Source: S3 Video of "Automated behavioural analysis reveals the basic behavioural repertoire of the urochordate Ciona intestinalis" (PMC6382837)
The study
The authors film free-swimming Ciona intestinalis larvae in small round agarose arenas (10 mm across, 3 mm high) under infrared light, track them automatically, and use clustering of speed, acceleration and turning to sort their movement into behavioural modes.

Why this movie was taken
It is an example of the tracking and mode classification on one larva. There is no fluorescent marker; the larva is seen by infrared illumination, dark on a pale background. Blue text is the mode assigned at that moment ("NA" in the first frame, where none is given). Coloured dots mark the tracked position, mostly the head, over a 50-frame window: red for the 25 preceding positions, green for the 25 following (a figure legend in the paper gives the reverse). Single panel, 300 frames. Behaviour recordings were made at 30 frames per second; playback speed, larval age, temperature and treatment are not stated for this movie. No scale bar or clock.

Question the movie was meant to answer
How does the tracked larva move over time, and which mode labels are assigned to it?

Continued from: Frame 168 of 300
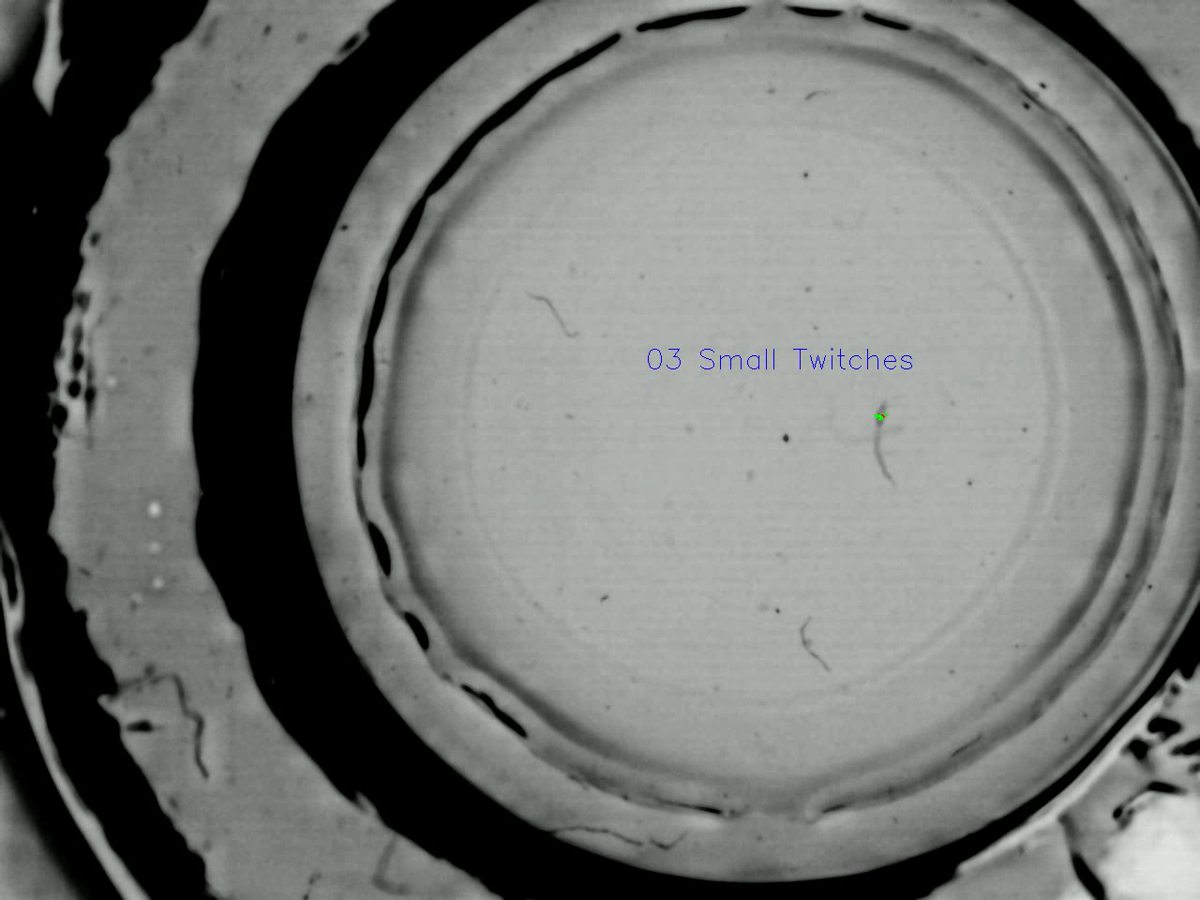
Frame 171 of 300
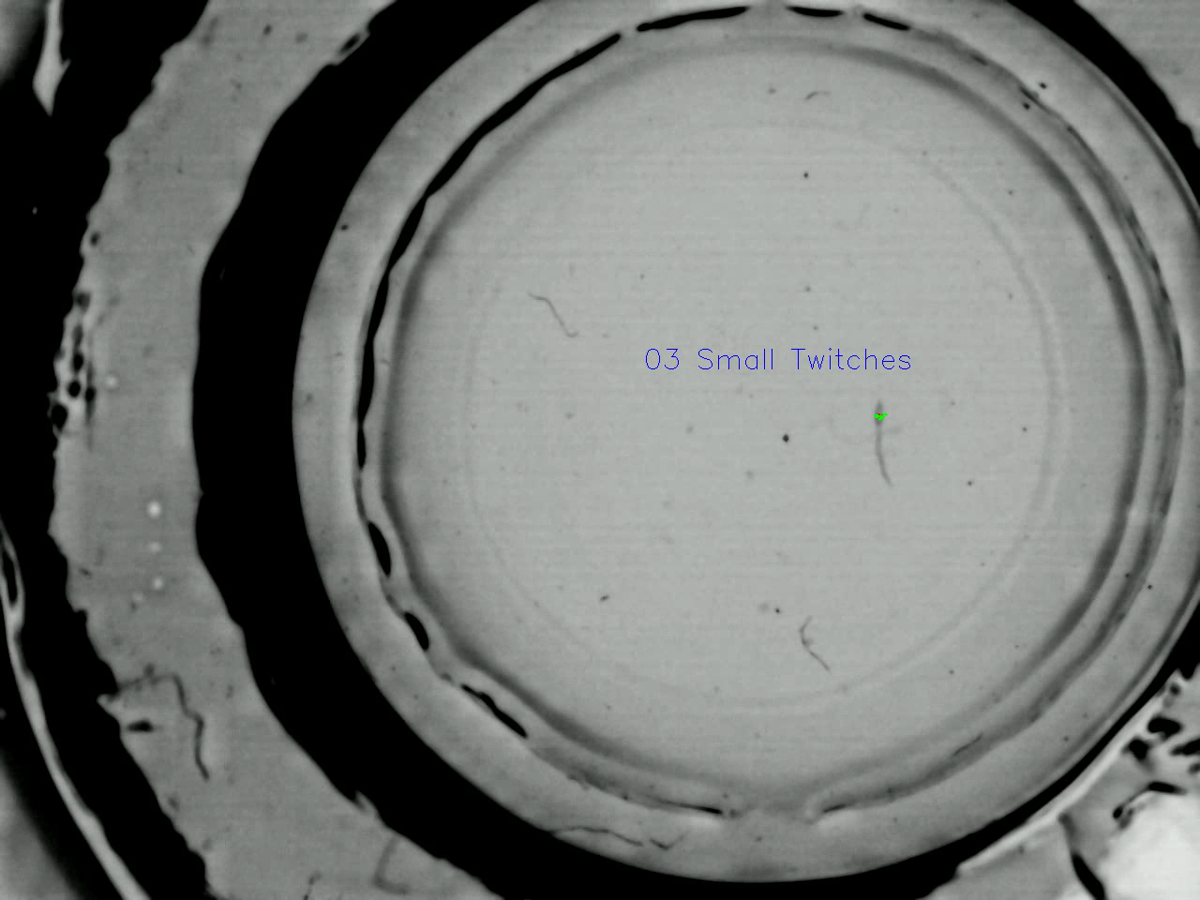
The larva is resting between flicks, with neither muscle band producing a visible new bend. Over these three frames, about 0.1 s if playback matches recording, the tail keeps its shallow curve to the usual side and only eases slightly straighter, while the trunk turns a few degrees further into line with it. So small and slow a change probably reflects the last of the notochord's recoil, damped by the water, as muscle tension fades. Weak activity of the opposite band could produce the same drift, but the trunk-tail junction has not flexed to the other side as it did at frame 49.

The hold slightly strengthens the idea that this shallow curve is near the resting posture. The larva gains no ground, and the upcoming tracked positions stay clustered at the trunk, so little travel follows over the next 25 frames. "Small Twitches" continues through this near-still pause, so the label does not mark a muscle contraction at every frame.

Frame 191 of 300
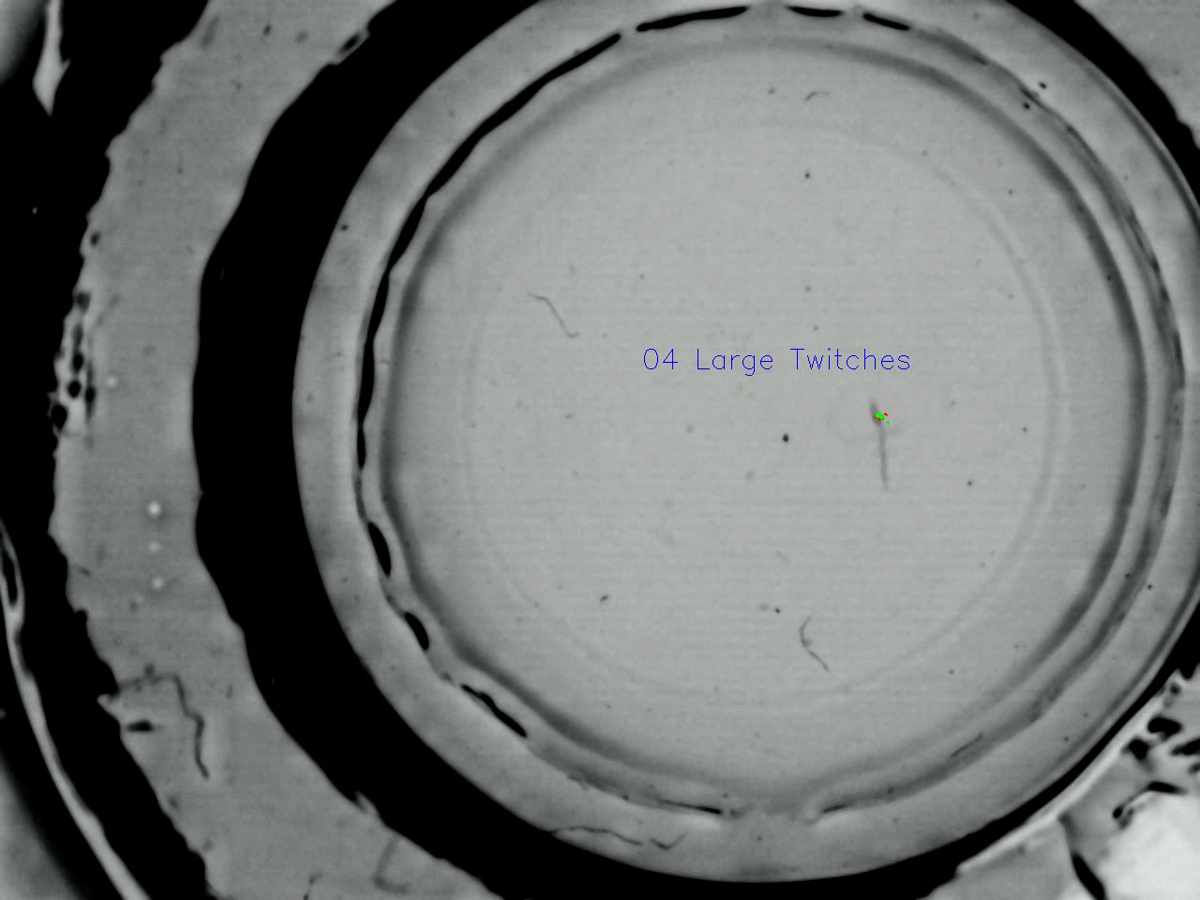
The larva ends its brief rest and flicks twice in quick succession. The tail folds near the trunk at frames 172-173 and is almost straight again by frame 175. It folds more deeply at frames 183-185, the curve slides toward the tip through frame 188, and the tail is straight by frame 190. With the fold at frames 163-164, the bends are about 10 frames apart, roughly 0.3 s if playback matches recording: a short, fairly regular bout within otherwise irregular timing.

Between these folds, at frames 175-181 and again at 189-191, the trunk tips to the opposite side and the tail base flexes with it, as at frames 30-31 and 48-49. Passive recoil alone does not readily explain that, so the opposite muscle band probably adds a weak stroke between the strong ones. The curve's passage from trunk to tip indicates an anterior-to-posterior wave in each strong stroke. Such an asymmetric beat swings the trunk with little thrust. Ciona larvae in other work also show repeated flicks to one side built from asymmetric tail beats [PMC9352054]. The larva gains no ground, and the label changes to "Large Twitches" at frame 174.

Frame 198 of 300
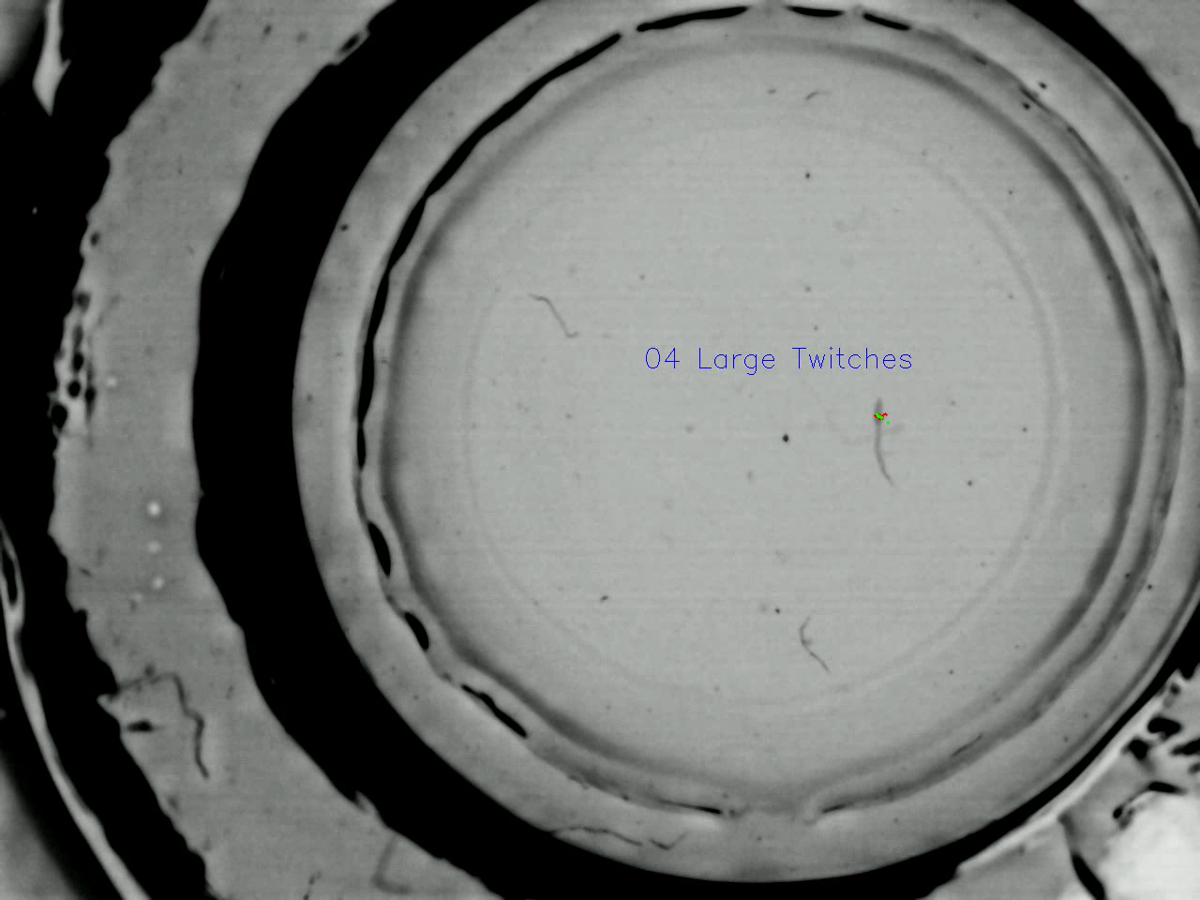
The larva makes another one-sided flick, and its formation can be followed frame by frame. The tail is straight at frame 191, with the trunk still tipped to the opposite side. It begins to bend near the trunk at frame 192 and is sharply folded there by frame 193. At most about 0.07 s passes if playback matches recording, which again favours active contraction of the concave-side muscle band.

By frame 195 the front of the tail has opened and the curve lies farther back, then it eases through frame 198. This repeats the front-to-back shift seen after frame 184 and probably reflects muscle activity that starts at the innervated front of the band, although a flexible tail dragging through water could also pass a bend backward. The folds at frames 184 and 193 keep the roughly 10-frame spacing. At frames 196-197 the tail base bows very slightly to the other side, much less than at frame 190, so any opposite stroke here is weak. The tail ends in a shallow curve, and the larva stays in place under "Large Twitches".

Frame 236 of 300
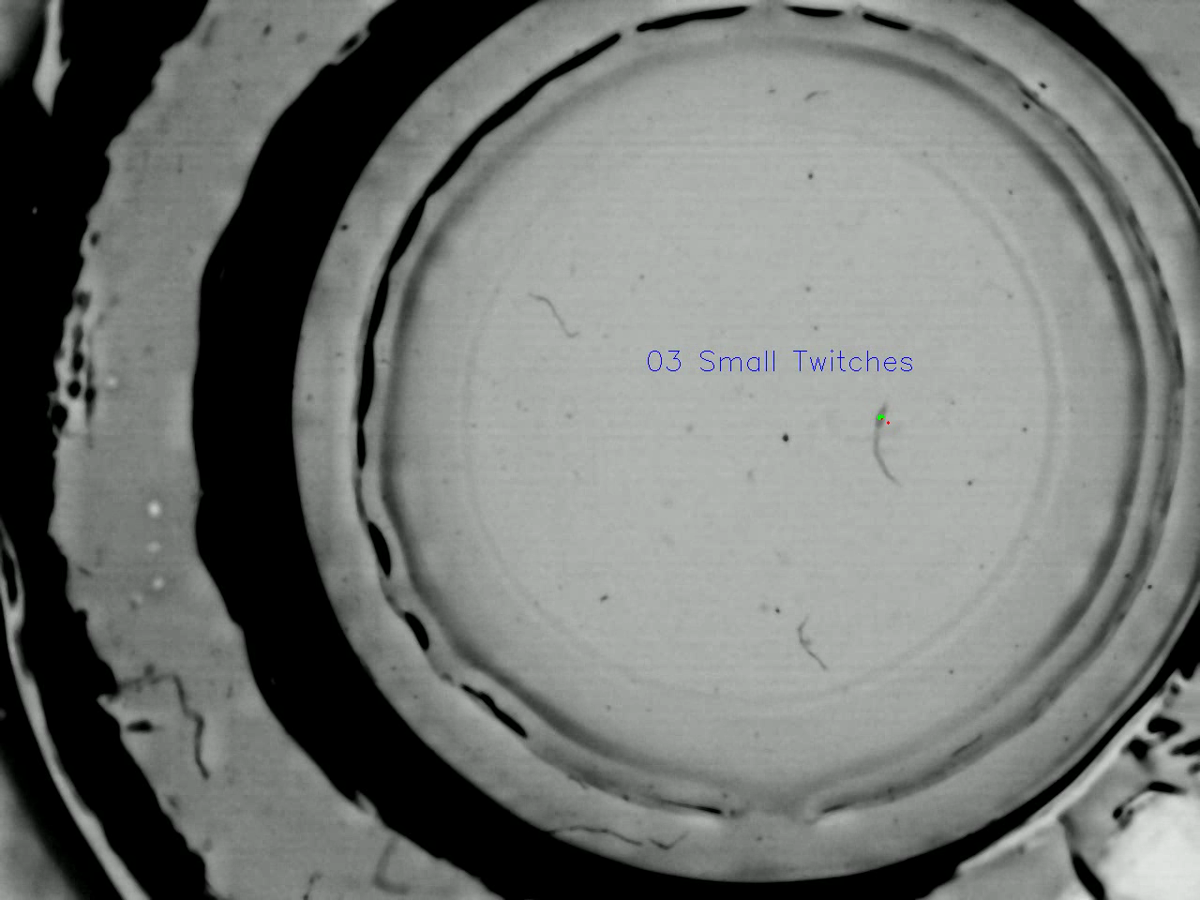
The larva keeps flicking to the usual side, and one of these folds is among its deepest. A small bend at frame 202 is followed by a C at frames 207-208 that relaxes only partly. At frame 213 the body folds in a single frame to about 136 degrees between trunk and tail tip, then opens over the next four or five frames as the curve moves toward the tip. The larva is quieter through frames 217-224, holding a shallow arc, and bends again to a slower, moderate C at frame 231 before easing back to the arc by frame 236.

The jump at frame 213 again starts from a tail that had not straightened, as at frame 121, which supports the idea that contractions of one band can add up. The slower bend at 231 suggests more gradual motor drive. No opposite stroke is evident here, and the tail does not return to straight between bends, so the one-sided drive or tone has probably increased.

The single preceding position lying toward the concave side records the fold at frame 213. The rest stay clustered at the trunk, so the larva does not travel. "Large Twitches" gives way to "Small Twitches" at frame 221, soon after that fold.

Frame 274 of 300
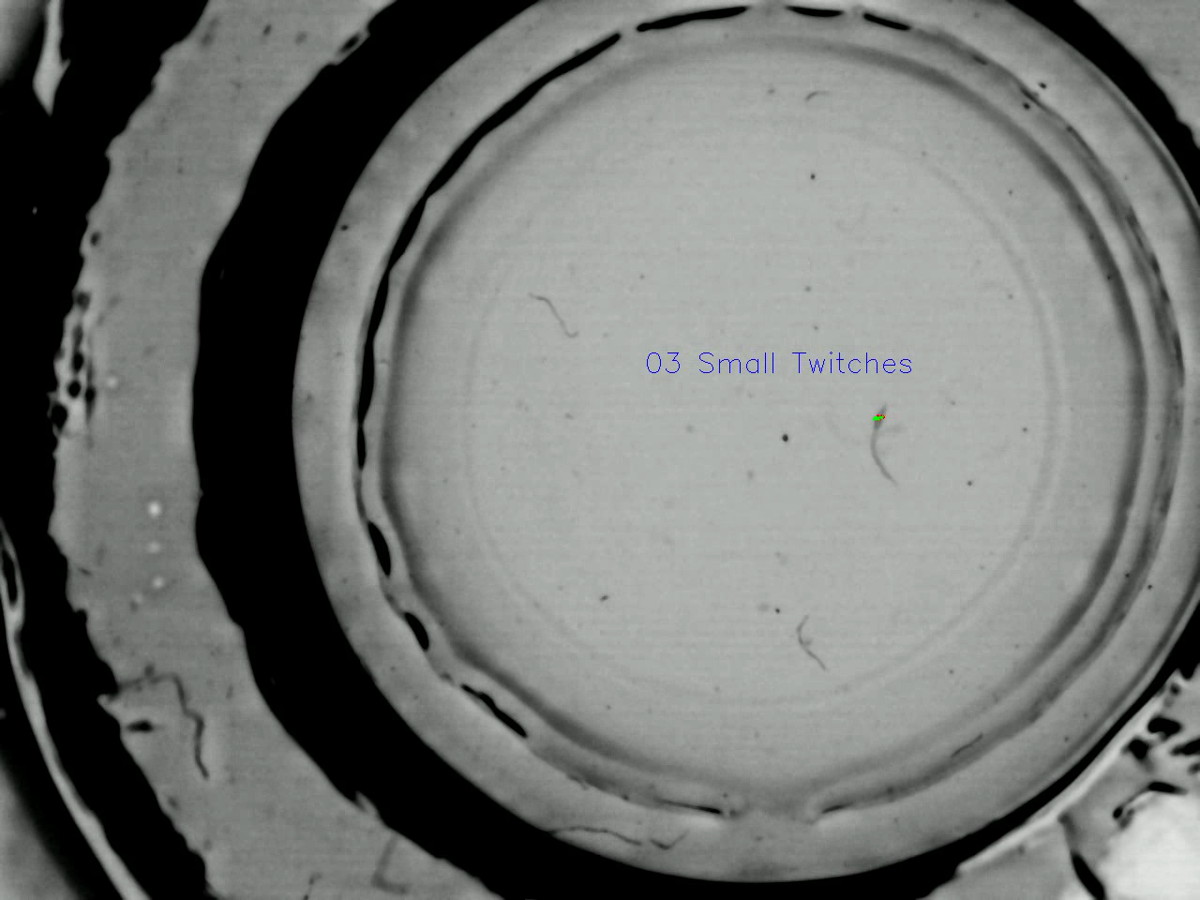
The larva holds a shallow arc to the usual side and interrupts it with three more bends. A small one peaks at frames 242-243. A full C, drawing the trunk over, forms at frames 250-252 and opens gradually by about frame 256. A third bend peaks at frame 260 and passes out through the tip by frame 262. The tail then stays quiet in its arc from about frame 264 through frame 274.

The opening after frame 252 is slower than after earlier flicks, about 0.15 s if playback matches recording, so tension in the concave-side band probably fades gradually. The tail never straightens fully between bends. Inactive larvae filmed in the same study hold their tails much straighter, so this arc is more likely to include weak sustained contraction of one band than to be simple rest, although resting shape may differ between larvae.

The tracked positions stay clustered at the trunk even during the deep C, because that point lies near where the body pivots. They show that the larva does not travel, but they cannot show that it is still. "Small Twitches" covers the full C and the quiet arc alike.

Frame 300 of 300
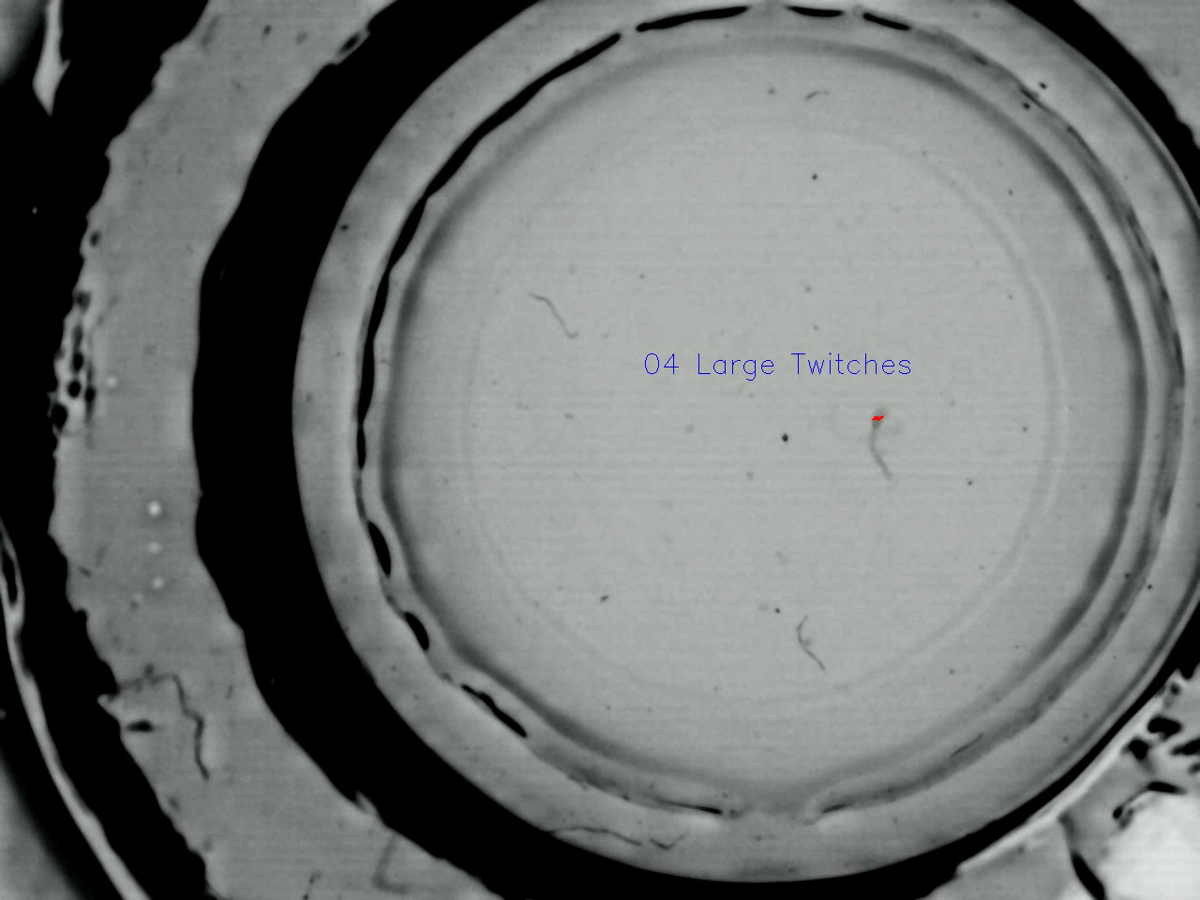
The larva leaves its quiet arc and flicks again, this time with a clear opposite stroke, still without swimming. The held arc eases to nearly straight by frame 283. From frame 289 the tail bends to the usual side and reaches a C by frames 291-292, drawing the trunk over. The front then opens while the rear stays curved through frame 296. At frames 297-299 the trunk and tail base swing to the opposite side, about 20 degrees at frame 298, and the whole tail is straight or slightly reversed. In the final frame the body snaps back into a new bend to the usual side.

That sequence, a strong stroke, a weak opposite one and a strong one again within about ten frames, is most simply explained by both muscle bands being driven in turn but unequally. Recoil alone would not carry the trunk across the midline and then reverse in one frame. The opposite stroke is brief and shallow, so the beat yields little thrust.

"Large Twitches" begins at frame 285, before the bend, as expected of a label that also uses upcoming positions. The trunk rocks but ends almost where it began: its base shifts only about a twenty-fifth of the body length across the movie.

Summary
The larva moves by bending a notochord-stiffened tail with a muscle band on each side, which in other work is driven by cholinergic motor neurons. Left-right alternation gives swimming [PMC2822779]. Here every strong bend falls to one side, with only weak, brief strokes to the other, so the larva flicks in place.

It flicks throughout the movie. Bends peak at frames 18, 38, 71, 86 and 96 (0.6-3.2 s at 30 frames per second), then build through 110 and 116 to the deepest fold at 121-124 (about 4.1 s). Further folds come at 136, 145, 163, 173, 184 and 193, then at 208, 213 (7.1 s) and 231. Slower bends at 243, 252 and 260 interrupt a held arc, and flicking resumes at 291 (9.7 s). Spacing varies from about 7 to 33 frames, with only short runs near 10. Many folds rise in one or two frames, which favours active contraction. They then usually pass toward the tip. Weak opposite flexions appear at 30-31, 48-49, 139-141, 147, 175-181, 189-191 and 297-299.

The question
The movie answers this for one larva. The trunk rocks with each flick, but its base ends about a twenty-fifth of a body length from where it began.

The labels are NA (frames 1-25), Small Twitches (26-87), Large Twitches (88-119), Slow Active Swimming (120), Large (121-124), Slow Active Swimming (125-126), Large (127-156), Small (157-166), Large (167), Small (168-173), Large (174-220), Small (221-284) and Large (285-300).

Each label is computed from about 50 frames of tracked position, so it follows tail shape only loosely. Small Twitches covers full Cs (38, 71, 252) and quiet pauses. Slow Active Swimming appears for three frames around the deepest fold, without visible swimming. One nearly stationary larva cannot show the full repertoire.

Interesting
First, all strong bends share one side. The bias is clear here, but its cause is not: motor drive, muscle strength or resting tail shape could be asymmetric. In other work the wiring of the motor ganglion is asymmetric and predicts flicks mainly to one fixed side in each animal [PMC5140270], while larvae lacking the glycine receptor make series of one-sided flicks instead of alternating strokes [PMC2822779]. Calcium imaging of both muscle bands across many larvae would test whether this larva's inhibition or its drive is lopsided.

Second, bends that start near the trunk reach the tip two or three frames later, and weak opposite strokes follow several of them. Flicks may therefore be swimming strokes driven unequally on the two sides. I am moderately unsure: passive drag could also carry a bend backward, and with reported flicks near 10 Hz and swimming near 33 Hz [PMC5140270], 30 frames per second could miss brief opposing strokes. Faster filming with muscle calcium imaging would separate these.

Third, the two deepest folds (121 and 213) jump in one frame from a tail that was still bent. Contractions of one band may add together when they follow closely, or the motor command may simply be stronger. Confidence is low with two cases. Recording motor neuron and muscle calcium through such pairs of flicks would test it.

